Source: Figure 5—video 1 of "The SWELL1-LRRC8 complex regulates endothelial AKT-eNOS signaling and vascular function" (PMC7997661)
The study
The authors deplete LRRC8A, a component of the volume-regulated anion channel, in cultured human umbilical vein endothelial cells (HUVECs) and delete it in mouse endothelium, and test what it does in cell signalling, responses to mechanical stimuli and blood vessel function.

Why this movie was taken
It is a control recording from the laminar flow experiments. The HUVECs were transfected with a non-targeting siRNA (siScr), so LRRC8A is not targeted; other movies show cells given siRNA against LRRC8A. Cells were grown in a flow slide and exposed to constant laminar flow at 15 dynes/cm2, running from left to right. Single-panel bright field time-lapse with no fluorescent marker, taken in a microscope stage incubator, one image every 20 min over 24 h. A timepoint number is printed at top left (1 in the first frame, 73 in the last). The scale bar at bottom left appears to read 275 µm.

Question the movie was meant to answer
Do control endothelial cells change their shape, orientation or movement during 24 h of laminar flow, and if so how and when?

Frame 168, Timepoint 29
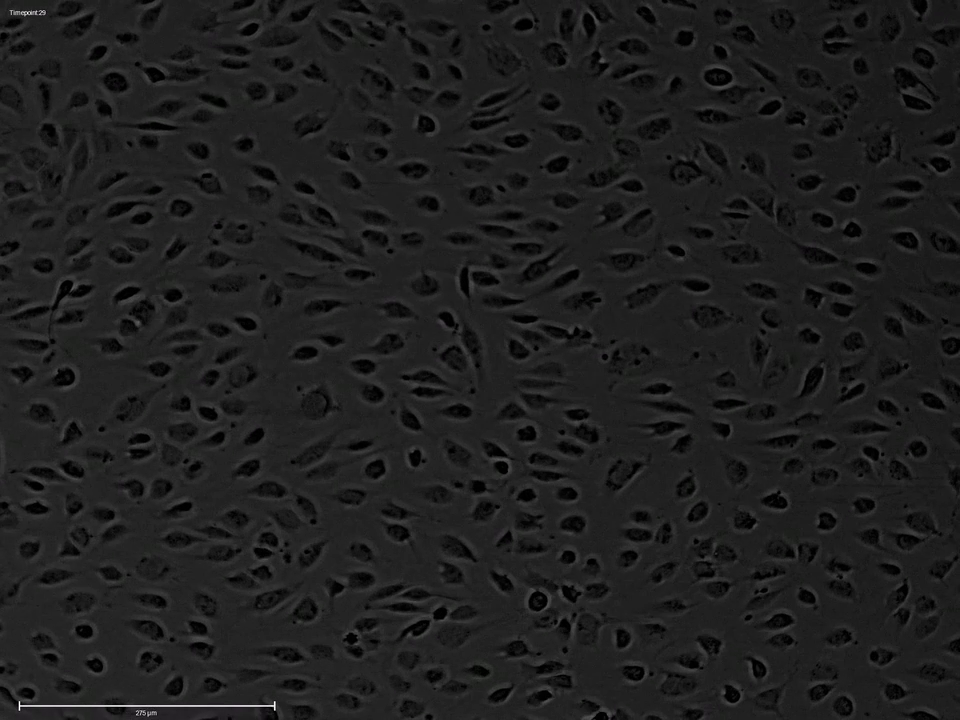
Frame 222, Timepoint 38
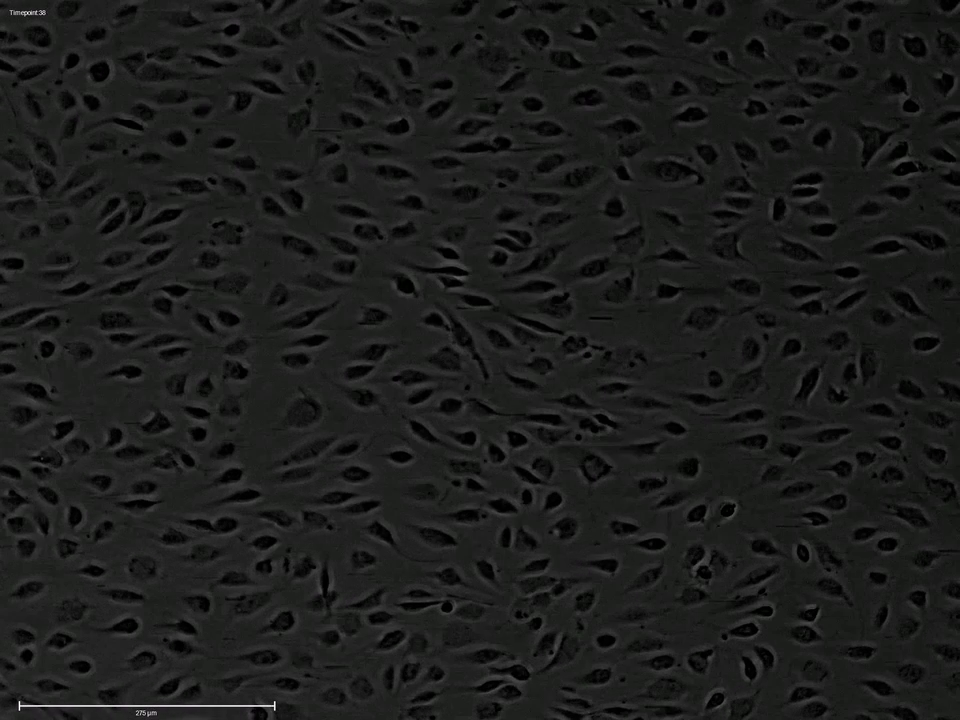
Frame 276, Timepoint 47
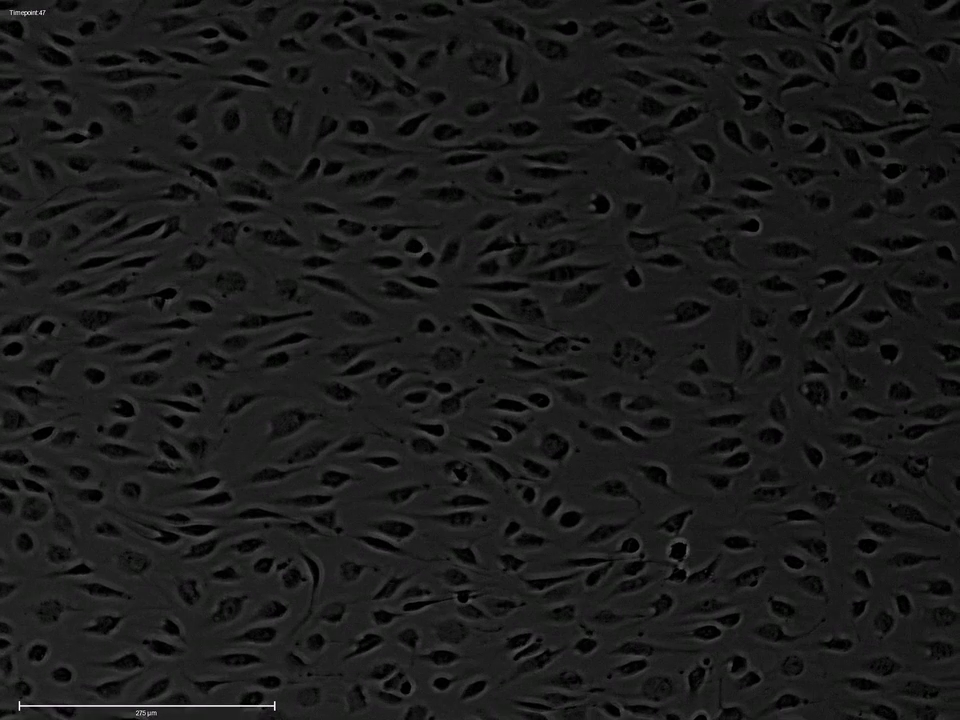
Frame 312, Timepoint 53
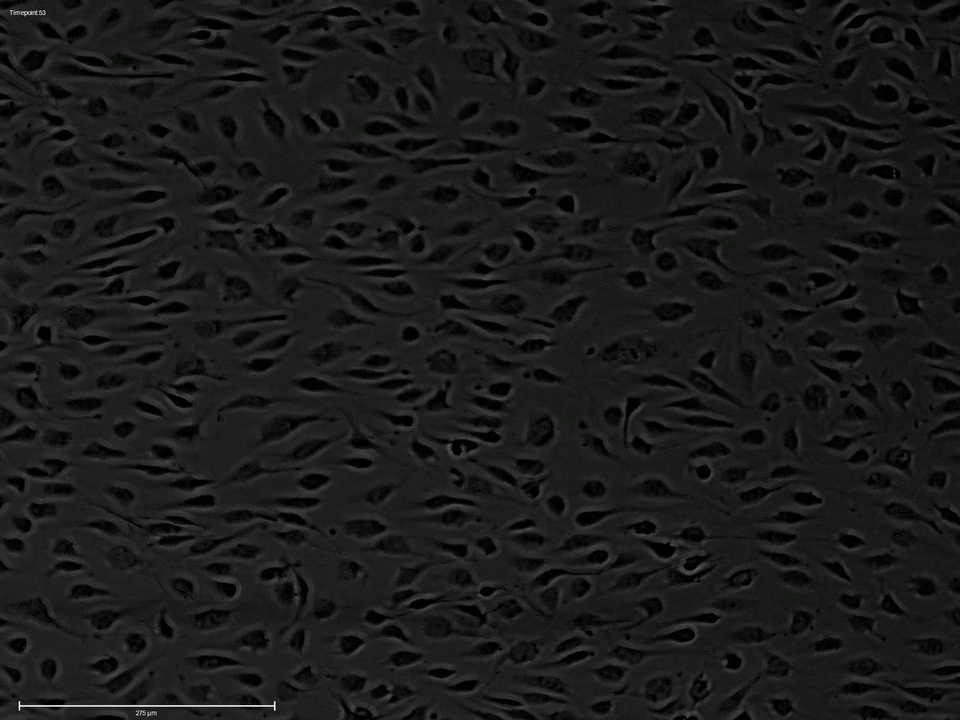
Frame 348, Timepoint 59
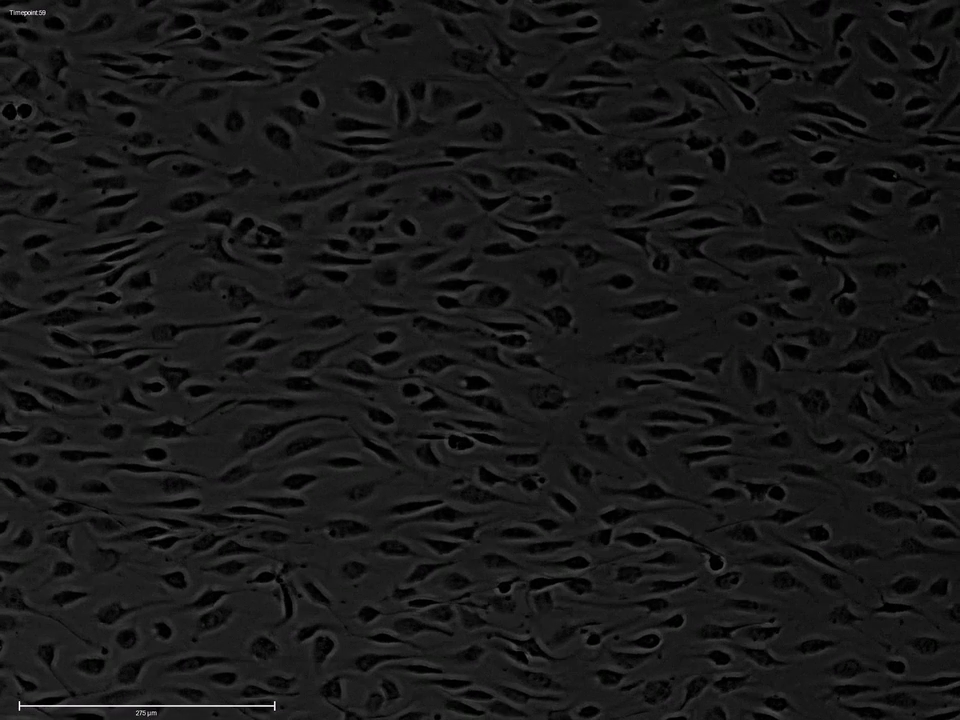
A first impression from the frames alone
Upstream crawling rises and then fades while elongation is still increasing. Seen and measured in the notes: upstream speed is about 5 to 6 µm per hour between roughly 9 and 18 h and falls to about 2 µm per hour at the end. Orientation is nearly settled by 12 h, yet length-to-width keeps growing to about three. Speed is therefore not simply set by shape or alignment. Inference: maturing adhesions and stress fibres, tighter junctions, rising crowding or adaptation of the flow signal could brake migration. In that case crawling would be a transient phase of adaptation and elongation its slower end product.

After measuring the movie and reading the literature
Upstream crawling peaks, then roughly halves
In both filmed fields of control vessel-lining cells under steady flow, net crawling against the flow built up for about 16 hours and then fell by roughly half while the cells kept getting longer, partly because they slowed and more because they moved less consistently in one direction; the cause is untested.

What could not be tested comes first: the files hold no static sheet of the same age, no flow log and nothing beyond 24 h, so the cause of the slowdown is open.

Vessel-lining cells under steady flow line up with it, stretch and crawl against it. The reader saw the crawl rise and fade while stretching continued. That is confirmed in 2 of 2 control fields. In the main movie net upstream velocity is 0.8 µm/h at the start, over 5 by 9 h, about 6 at 16-17 h and about 2.5 at 22.8 h. Patch matching gives 5.3 falling to 1.65 and recovers an injected shift; whole-image registration has the same course. Of cells followed through both periods, about 75 of 115 in the main movie and 127 of 196 in video 2 lost upstream velocity; a third did not. Late/middle ratios are 0.34-0.68 and 0.34-0.60. Orientation order reaches 0.61 by 9 h and creeps to 0.75; aspect ratio goes from 2.0 to 2.9.

The fade has two parts. From 14-18 h to the end, speed falls by 22-25% and directionality from about 0.66 to 0.41, so roughly a third is slowing and two thirds lost direction. The second part may be inflated by position noise along long cells, which was not tested. The fade appears in aligned cells and all five shape classes of each field, and local spacing does not predict velocity. Shape, alignment and local crowding alone are therefore insufficient in these fields. Adhesion, junction or signal adaptation remain guesses.

Several results cut against a purely biological reading. All four movies share a pixel-change event and correlated brightness changes, so they are probably one run. LRRC8A-depleted video 3 also dips late (87 same-followed cells, -5.5 to -2.6, p=0.03), although its population interval spans zero; video 4 shows no clear fall. A late change in pump, medium or temperature, or culture ageing, thus stays a strong rival. Half the tracked cells are lost by the end. Drift specks were few in the main movie, and an approximate count rises in video 2.

The source paper plots length/width at 0, 8 and 24 h and one 24 h mean velocity, about 0.09 µm/min, which matches our scale; time-resolved velocity was not found in text, Figure 5 or its supplement. PMC10070331 already reports upstream crawling that peaks within 1 h of flow and falls to 0.54-fold by 6 h, and flow-independent slowing is known. This is a later, slower case of a known kind.

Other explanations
Late change in pump output, medium, temperature or light exposure, or ageing of the culture: about 32%. For: peristaltic circuit without a log, no static control, probably one run, late dip also in siLrrc8a video 3. Against: order and aspect ratio keep rising in controls; siLrrc8a fields show no fall at 18-21 h, though they respond weakly and are a soft test.
Crowding or jamming: about 8%. Against: no relation of velocity to neighbour distance in either control; approximate counts in main 601 at start, 577 at end. For: approximate count in video 2 rises from 633 to 812, though the counter splits long bodies. Density is not excluded.
Measurement effect: about 7%. Half the tracked cells are lost by the end, and position along the axis of a long thin cell is less certain, which could inflate back-and-forth motion. Patch matching confirms the net fall but shares the second weakness; this was not tested.
Stage drift: about 3%. Specks move far less than the 3-4 µm/h needed, but they were chosen for being nearly still and only 3-4 serve late main; one speck kept its place in main over tp 33-66 (1.3 px), bracketing the onset.
Divisions, cell loss and gaps scrambling motion: about 5%; rounded cells and clear spaces are visible late, not counted.

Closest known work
Nearest: PMC10070331 (opened at matching passages): endothelial monolayer under flow; PIV shows upstream motion with maximum speed within 1 h, falling to 0.54-fold by 5.5-6 h, below static by 4 h, while cells align. Same: transient upstream crawling that fades during alignment. Left as new: a much later peak (about 16 h) and fall (after about 18 h), in HUVECs already mostly aligned and still elongating, and the split into slowing and lost directionality.
PMC13731646 (passages): microvascular cells on impinging flow slow at once, stay stable for 20 h and move upstream; no late fall; static controls slow with crowding.
PMC5543552 (passages): brain-type endothelium slows from 0.2 to 0.1 µm/min in static and flow alike, so slowing with culture time can be independent of flow.
PMC9165505, PMC13535327 (passages): upstream polarity/migration and HUVEC velocity at 24 h; no time course in passages read.
PMC3798183 (not opened; abstract opening): upstream polarity.

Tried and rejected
Repeated or spliced frames: none beyond a codec refresh. Stage drift: too small, with the selection limit stated; the black blob in video 2 failed as a landmark because its thresholded edge wandered 97-121 px as the image darkened. Segmentation dropout: answered for net velocity by patch matching. Elongation braking migration: not supported, longer cells in main move upstream slightly faster (rho -0.03 to -0.27; -0.03 to -0.17 in video 2); in siLrrc8a video 3 the sign is opposite (up to +0.18). Local spacing: no relation; one small bin (under 30 µm, n=9) in main was fast upstream at 22-24 h, against the trend. My earlier phrase 'nearly unchanged speed' is withdrawn: speed falls 22-25% from 14-18 h. First speck script gave no output, rerun in a check. Not run: axis-position noise test, count of divisions and losses (call budget used). Ten literature searches; openly indexed abstracts only.

